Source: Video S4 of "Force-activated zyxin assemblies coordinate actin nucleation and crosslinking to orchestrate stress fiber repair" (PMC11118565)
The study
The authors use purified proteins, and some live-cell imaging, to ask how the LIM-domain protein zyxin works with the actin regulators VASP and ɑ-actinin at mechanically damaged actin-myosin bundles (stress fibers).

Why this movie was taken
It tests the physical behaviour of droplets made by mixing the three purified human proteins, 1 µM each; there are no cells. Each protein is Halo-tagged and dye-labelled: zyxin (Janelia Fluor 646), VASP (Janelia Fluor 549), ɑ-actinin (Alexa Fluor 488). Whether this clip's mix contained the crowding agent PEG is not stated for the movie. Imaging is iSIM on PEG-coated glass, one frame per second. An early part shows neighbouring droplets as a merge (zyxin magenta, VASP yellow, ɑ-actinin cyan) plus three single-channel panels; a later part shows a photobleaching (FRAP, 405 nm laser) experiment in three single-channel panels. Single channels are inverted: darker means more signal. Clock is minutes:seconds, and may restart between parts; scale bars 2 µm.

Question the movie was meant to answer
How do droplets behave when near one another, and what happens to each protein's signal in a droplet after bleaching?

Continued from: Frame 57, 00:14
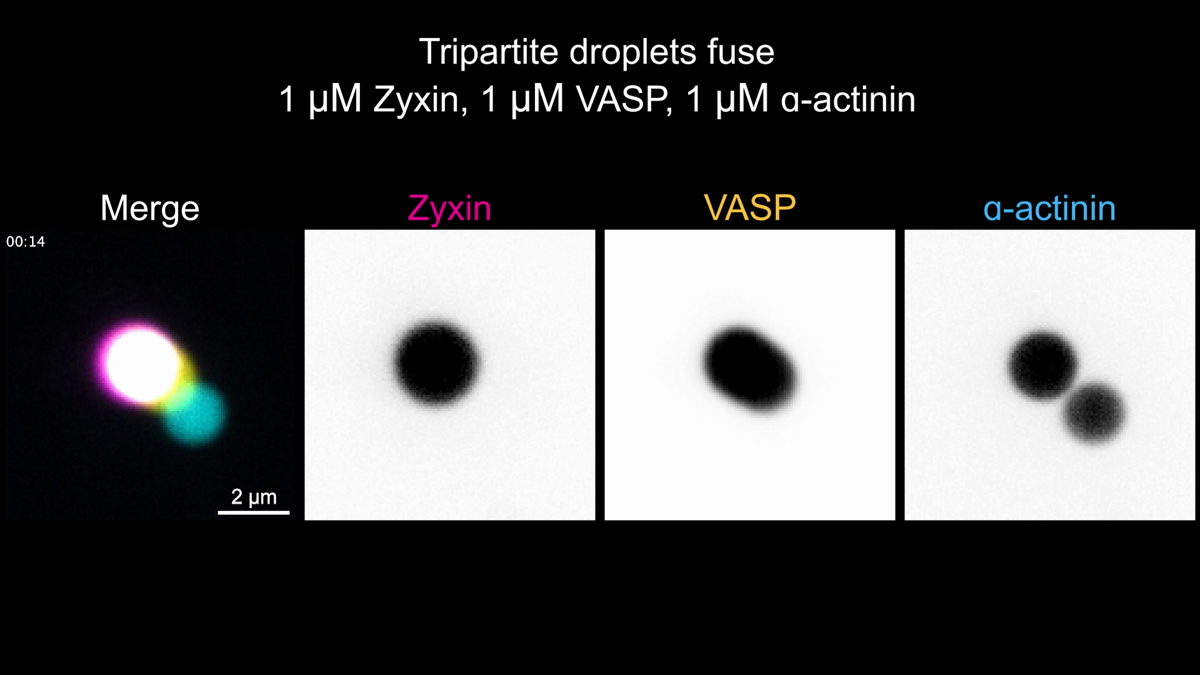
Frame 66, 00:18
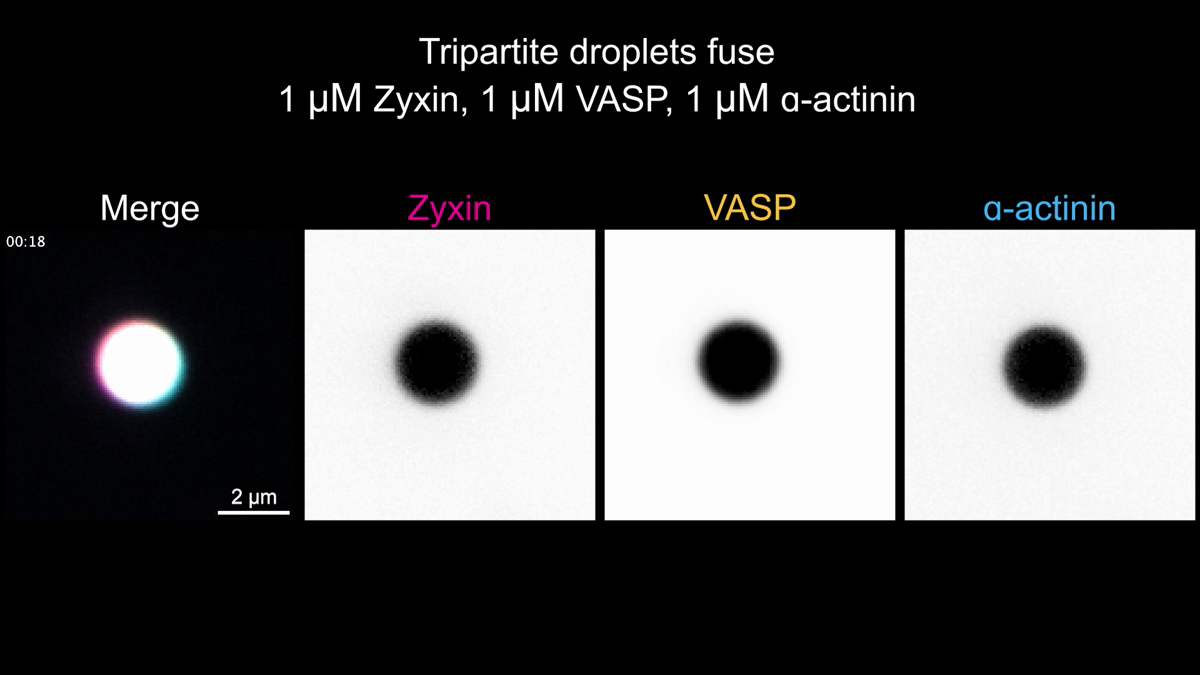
The merged droplet has settled at its lowest-surface-area shape and stays there. By 00:15 α-actinin, the last protein still showing two droplets, also forms one sphere, and zyxin, VASP and α-actinin keep the same outline through 00:18. This confirms that the differing shapes at 00:14 were successive moments of one fusion, with fusion and rounding taking about a second or less.

α-Actinin's sphere is about 2.3 µm wide, as expected if both droplets' volumes were combined and little spread onto the glass. Its centre lies within about 0.1 µm of the larger droplet's former centre, whereas free fusion should have shifted it by roughly 0.8 µm. The neighbour was therefore probably drawn into an anchored droplet, although drift is still possible.

The small offset that persists between proteins in this nearly still droplet looks like channel misalignment. No separate domains are visible, but near-saturated signal could hide uneven mixing, so molecular exchange remains untested.

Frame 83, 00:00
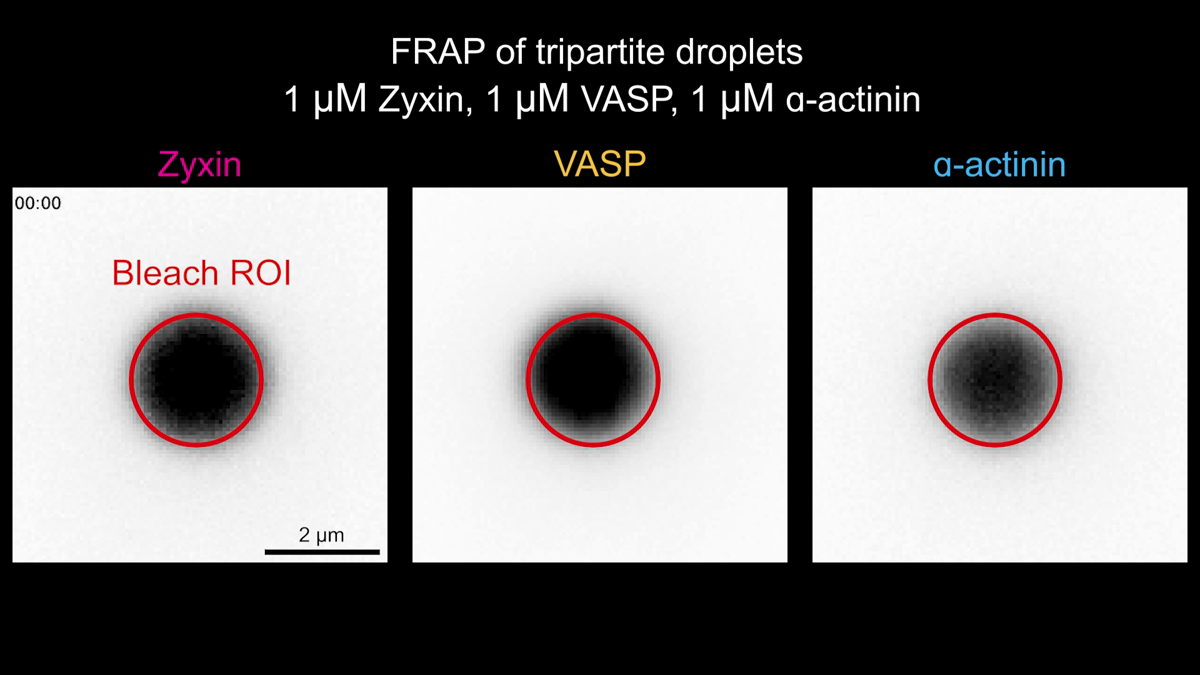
The experiment now turns from shape to molecular exchange, in what may be a different droplet, with the clock restarted. Zyxin, VASP and α-actinin are all still concentrated in one round body, so this is probably the state before bleaching.

The bleach region, about 2.3 µm across, covers almost the whole droplet, leaving only a faint rim outside that may be blur. If nearly all the dye inside is destroyed, recovery will depend mainly on labelled protein entering from solution while bleached protein leaves, rather than on mixing within the droplet. Slow or partial recovery would therefore not prove a gel: a protein held by many bonds, or scarce in solution, would also return slowly.

α-Actinin looks paler than zyxin and VASP, but separate dyes and display scaling mean this cannot be read as less protein. The 405 nm laser may also bleach the three dyes unequally, so each protein should be judged against its own starting signal.

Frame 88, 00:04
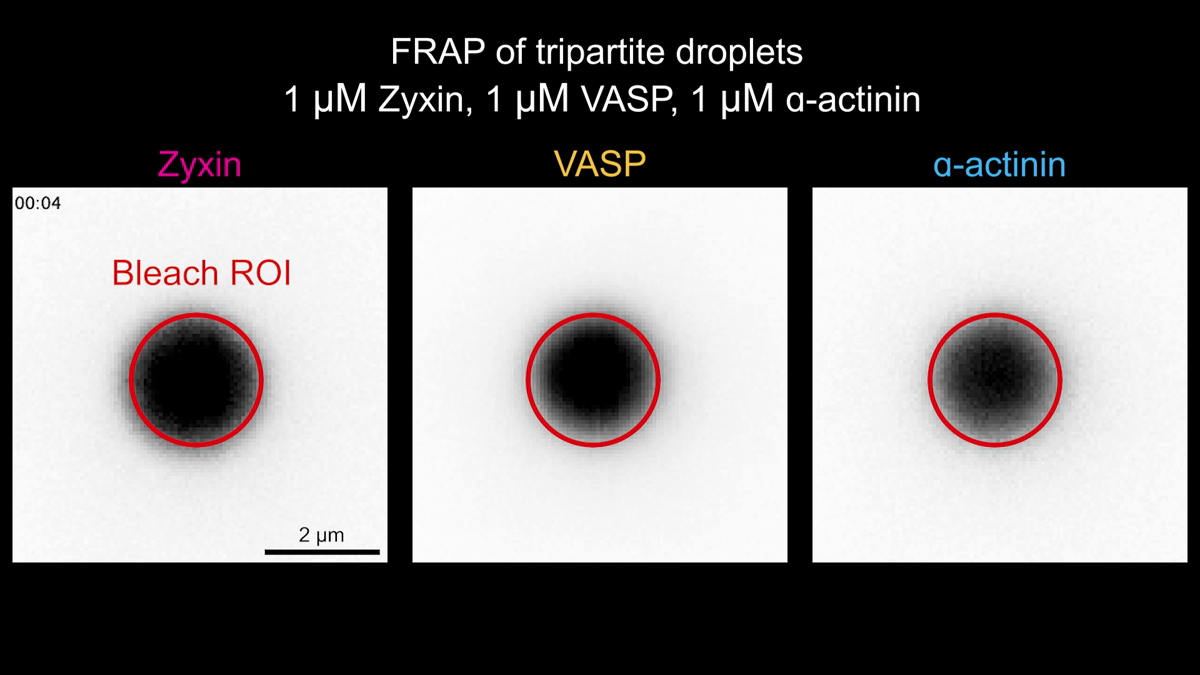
The droplet is holding steady and has not yet been bleached. Zyxin, VASP and α-actinin all stay concentrated in one round body through 00:04, with no sustained loss of signal. Molecules may already be moving in and out, but at steady state labelled protein leaving is matched by labelled protein entering, so exchange stays invisible until bleaching marks the molecules inside.

The droplet jiggles by roughly 0.1 to 0.2 µm, and the dense part of the VASP image narrows and widens again without a trend, probably from small movements through focus rather than a change in content. Such restricted motion suggests contact with the glass, unlike the free droplet that wandered earlier.

This stable baseline means a sharp drop could be credited to the laser rather than to imaging. α-Actinin gives the most sensitive check, because zyxin and VASP look saturated in the centre and could hide small losses.

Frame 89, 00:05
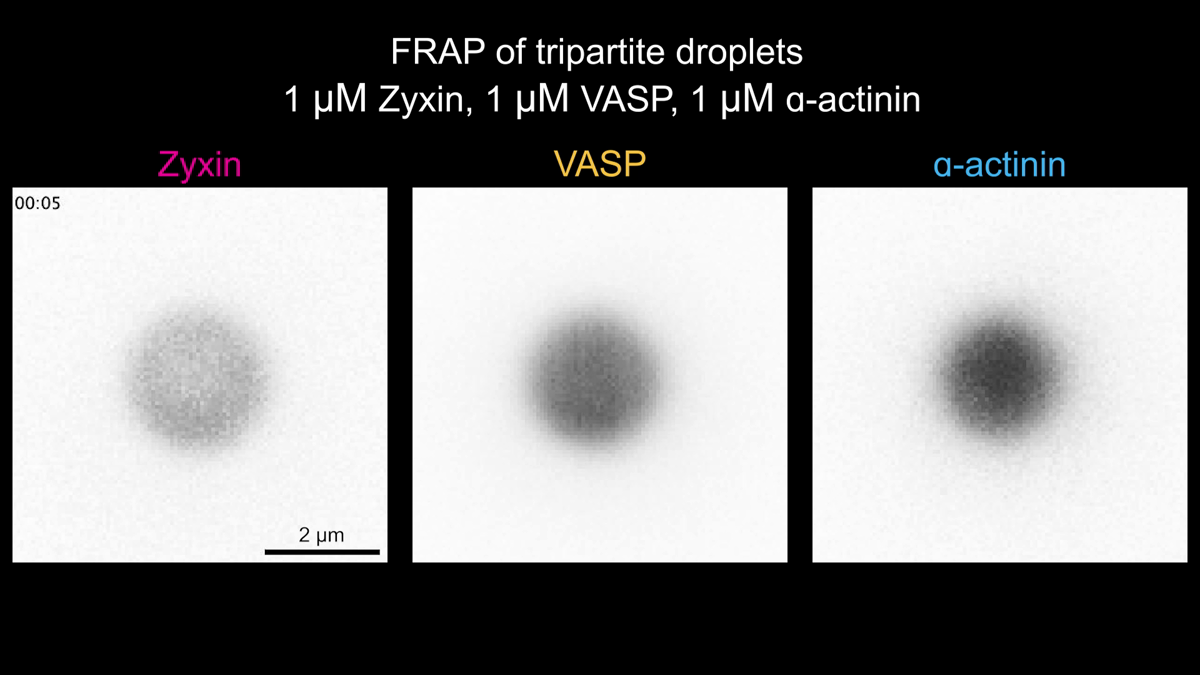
The laser has now destroyed much of the droplet's fluorescence while leaving the condensate itself intact. Zyxin's signal falls to a pale disc and VASP's to mid-grey, yet both keep a round outline of about the same size, so dyes were bleached rather than proteins expelled or the droplet dissolved. Because both looked saturated beforehand, their true losses are larger than they appear.

α-Actinin loses only about a quarter of its central signal. Its dye may have bleached less, or unbleached α-actinin may have exchanged in quickly before its image was taken. If it is exposed first, as the fusion and the drifting droplet in the earlier part indicated, its image could even predate some of the bleaching. The next frames should help separate these.

Residual zyxin is strongest around the rim, especially along one side, where VASP is also slightly stronger. Uneven bleaching, or a rim outside the bleach region, explains this most simply; fresh protein entering from solution is possible. Recovery has yet to be shown.

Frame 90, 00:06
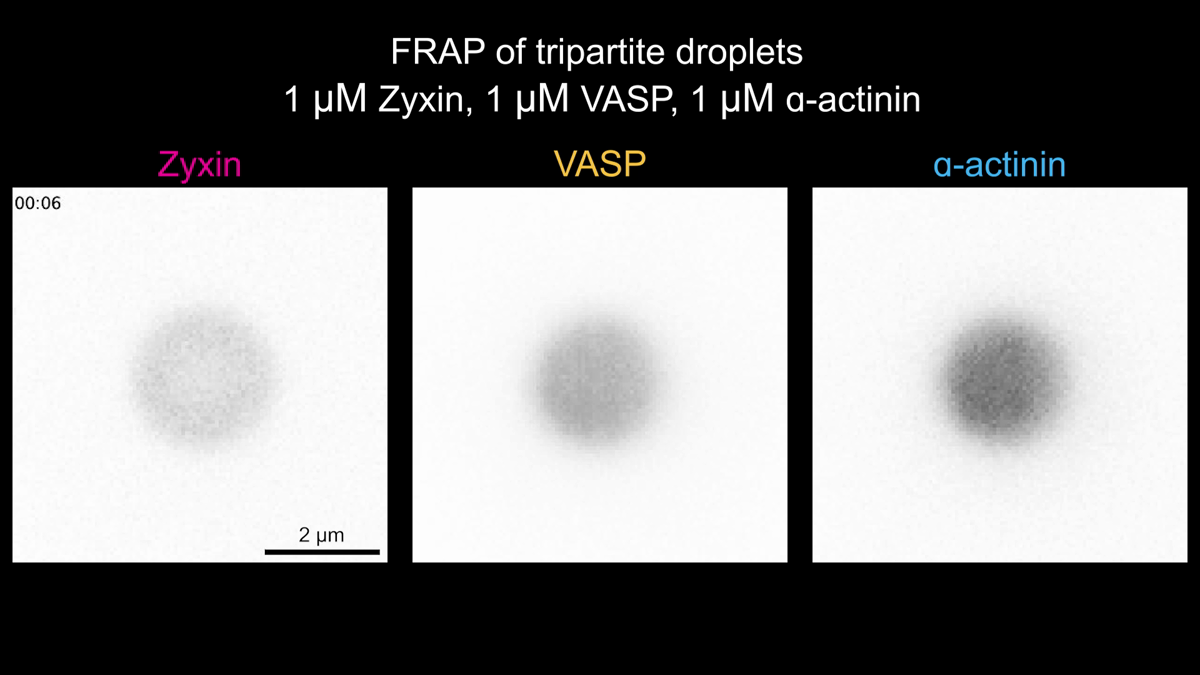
The droplet is still losing fluorescence, so bleaching outpaces any recovery and 00:05 probably caught the laser partway through. Zyxin and VASP fade further and α-actinin now drops clearly, although the signals were steady before 00:05, which argues against ordinary imaging exposure as the cause. All three proteins keep a round outline of similar size, so loss of dye still explains this better than dissolution or a large focus shift.

α-Actinin's delayed fall weakens the idea that rapid exchange had already refilled it at 00:05. Earlier exposure in each cycle, or a dye that bleaches less readily, fits better; it still retains the most visible signal.

Zyxin now forms a faint rim around a paler centre, and its earlier one-sided excess has mostly gone. Weaker bleaching at the edge could leave such a rim, as could fresh zyxin entering from solution. With total signal still falling, exchange may be under way but is not yet shown.

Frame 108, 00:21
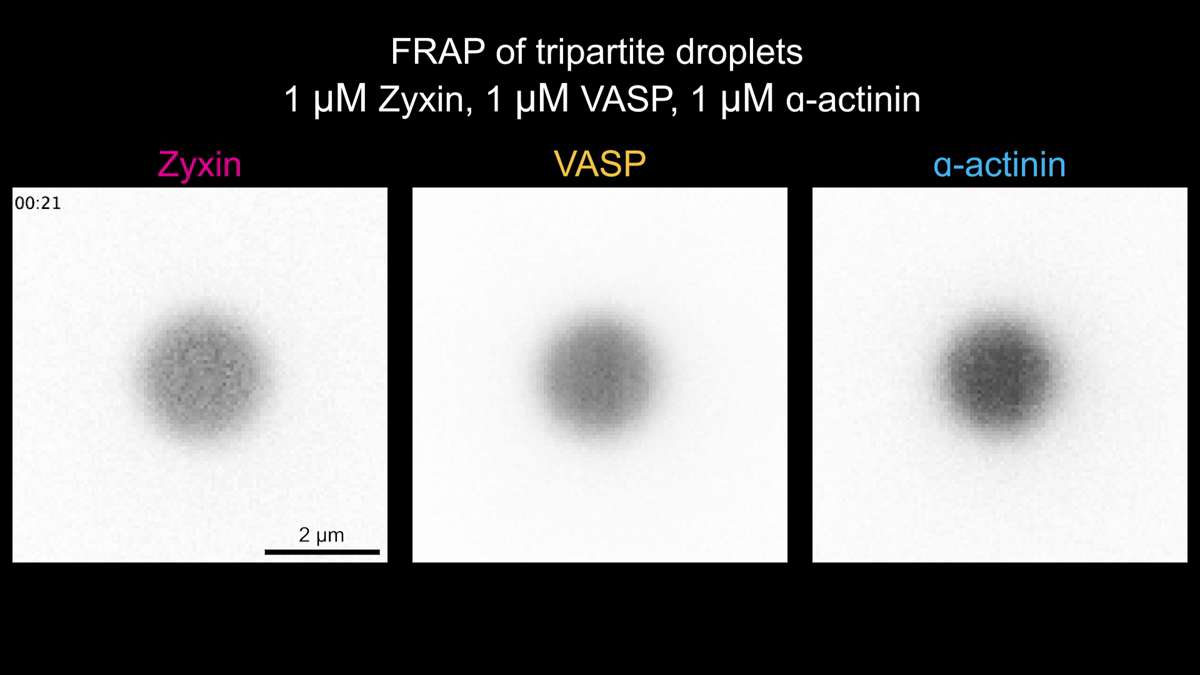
The droplet is now recovering, which suggests that molecules are exchanging between the condensate and solution. Zyxin rises steadily from about 00:07, from a pale disc to clear grey by 00:21. VASP and α-actinin gain less and do so early: much of their rise is complete by about 00:14, after which they slow and flicker, probably with focus. Compared in similarly wide discs, all three are truly brighter at 00:14 than at 00:06.

Because the bleach covered nearly the whole droplet, fresh labelled protein must largely have come from outside while bleached copies left, with the round body persisting. Zyxin's rim does not vanish at once: it is about 1.25 times the centre at 00:06 to 00:07, roughly equal from 00:09 to 00:14, and weaker than the centre by 00:21. VASP and α-actinin change much less in this respect, so focus alone does not explain it. Zyxin left or newly arriving at the edge therefore probably spreads inward over roughly ten seconds. Across a radius of about 1 µm this would mean diffusion near 0.01 µm²/s, a rough guess. In modelled droplets, recovery can be limited by supply, internal mixing or the surface (PMC11424094).

Dye reviving from a dark state could contribute, especially to the early rises. VASP's smaller gain could reflect tetramers held by several zyxin bonds, scarce supply, or its larger unbleached remainder. Recovery looks partial for zyxin and VASP, but their saturated baselines prevent exact fractions.

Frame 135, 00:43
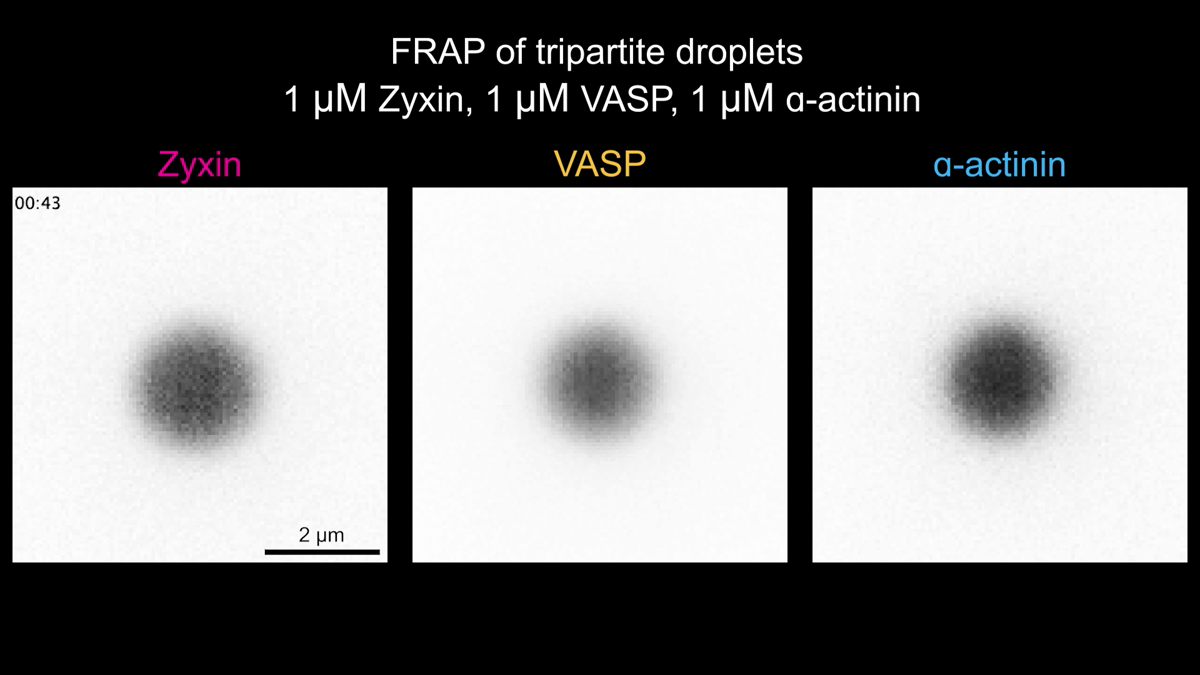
The droplet keeps exchanging zyxin with the solution, while VASP and α-actinin gain much less. The signals do not climb smoothly: all three darken in a slightly narrower disc by 00:28, pale as it widens by 00:36, then darken again by 00:43. Such shared reversals are more likely movement through focus than proteins leaving and returning together.

Comparing moments when the disc looks alike separates recovery from this flicker. Zyxin is clearly denser at 00:36 than at 00:21, and modestly denser at 00:43 than at 00:28. VASP is almost unchanged in the first comparison and slightly denser in the second; α-actinin gains slightly in both. So turnover continues over tens of seconds, with the largest visible gain for zyxin.

Zyxin's centre-to-edge profile has nearly stopped changing since about 00:24 while its signal still rises. Internal mixing now seems to keep pace with uptake, leaving supply or passage through the surface as the probable slower step. VASP's small gain could mean a fraction trapped by several bonds or a low supply in solution. Zyxin and VASP remain below their pre-bleach signals.

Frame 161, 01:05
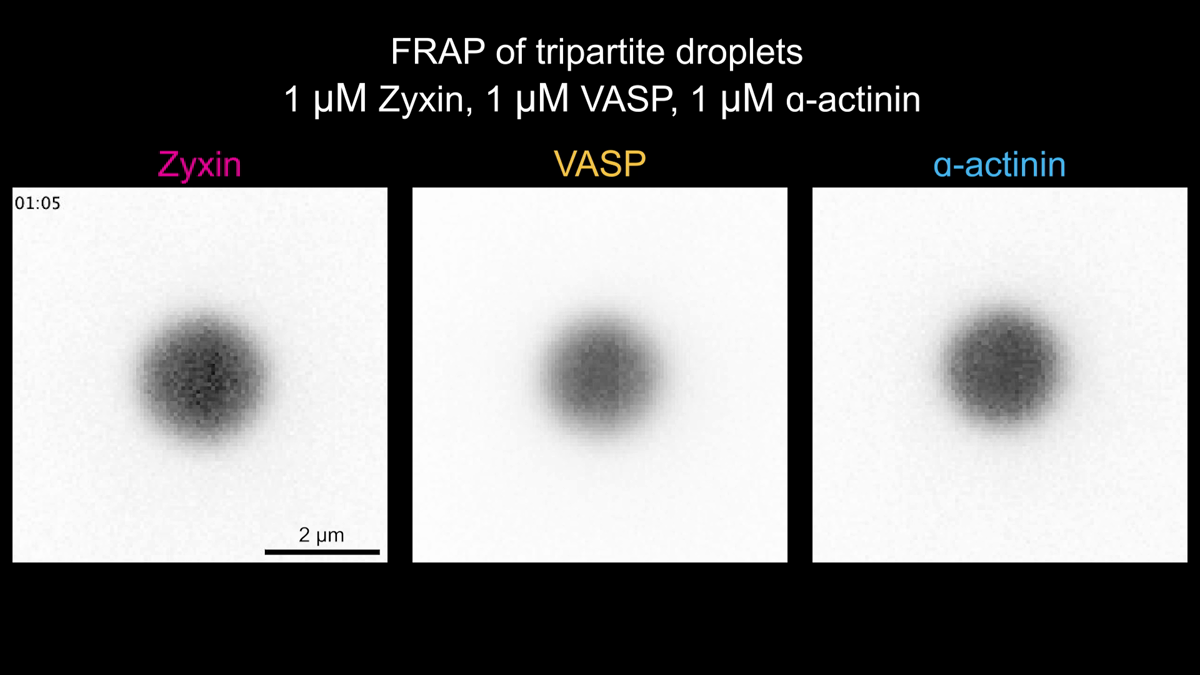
The droplet is still taking up fluorescent zyxin a minute after bleaching, while VASP and α-actinin gain little. All three signals pale together around 00:47 to 00:51 and strengthen by 00:54, another shared reversal that fits movement through focus. When similar wide discs are compared, zyxin is clearly denser at 01:05 than at 00:51, with VASP and α-actinin only modestly so. α-Actinin's drop from 00:43 to 01:05 therefore need not mean net loss.

Zyxin's profile keeps the same shape as it brightens, so entry from solution still looks slower than internal mixing. Slow exchange need not conflict with the earlier sub-second fusion: flow only requires bonds to swap partners inside the condensate, whereas escape requires a protein to release all its bonds at once. VASP differs from zyxin in having risen early and then nearly stalled, rather than climbing slowly throughout. That looks more like a small exchangeable fraction, perhaps because most tetramers stay multiply bonded, or a limited supply. Zyxin and VASP remain below their pre-bleach signals, and zyxin shows no firm plateau.

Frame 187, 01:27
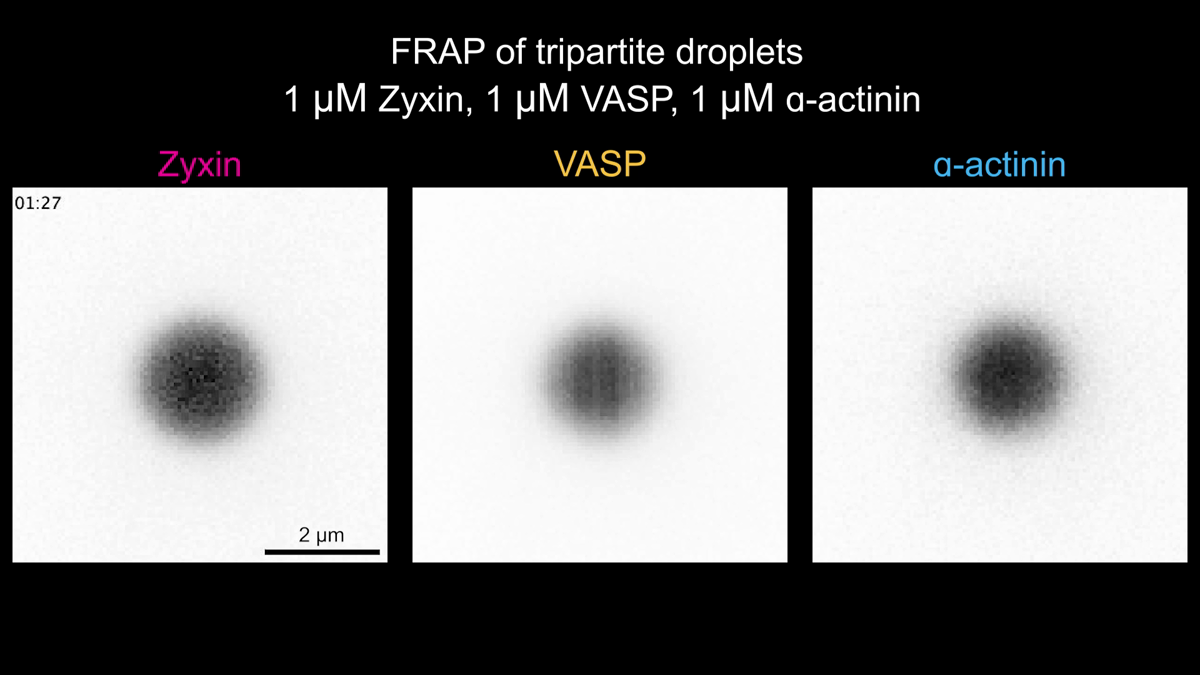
The droplet probably keeps exchanging protein with the solution, but the gain over these 22 seconds is small. Zyxin, VASP and α-actinin all darken in a slightly narrower disc around 01:19, then zyxin and VASP ease back as zyxin's disc widens, so that peak is more likely movement through focus than a burst of uptake. Between similar wide discs, zyxin is modestly denser at 01:23 than at 01:05, which fits continued replacement of bleached copies. Its slower climb could mean a plateau is near, though ongoing imaging bleaching could also hide late gains.

VASP remains the palest, as expected if the tetramer rarely releases all its bonds at once or is scarce in solution. α-Actinin ends darker than at 01:05, but in a smaller, softer-edged disc, so focus may account for much of that.

VASP's stripes at 01:27 probably come from scanning, not internal domains. The droplet stays round, so exchange has not visibly altered the condensate.

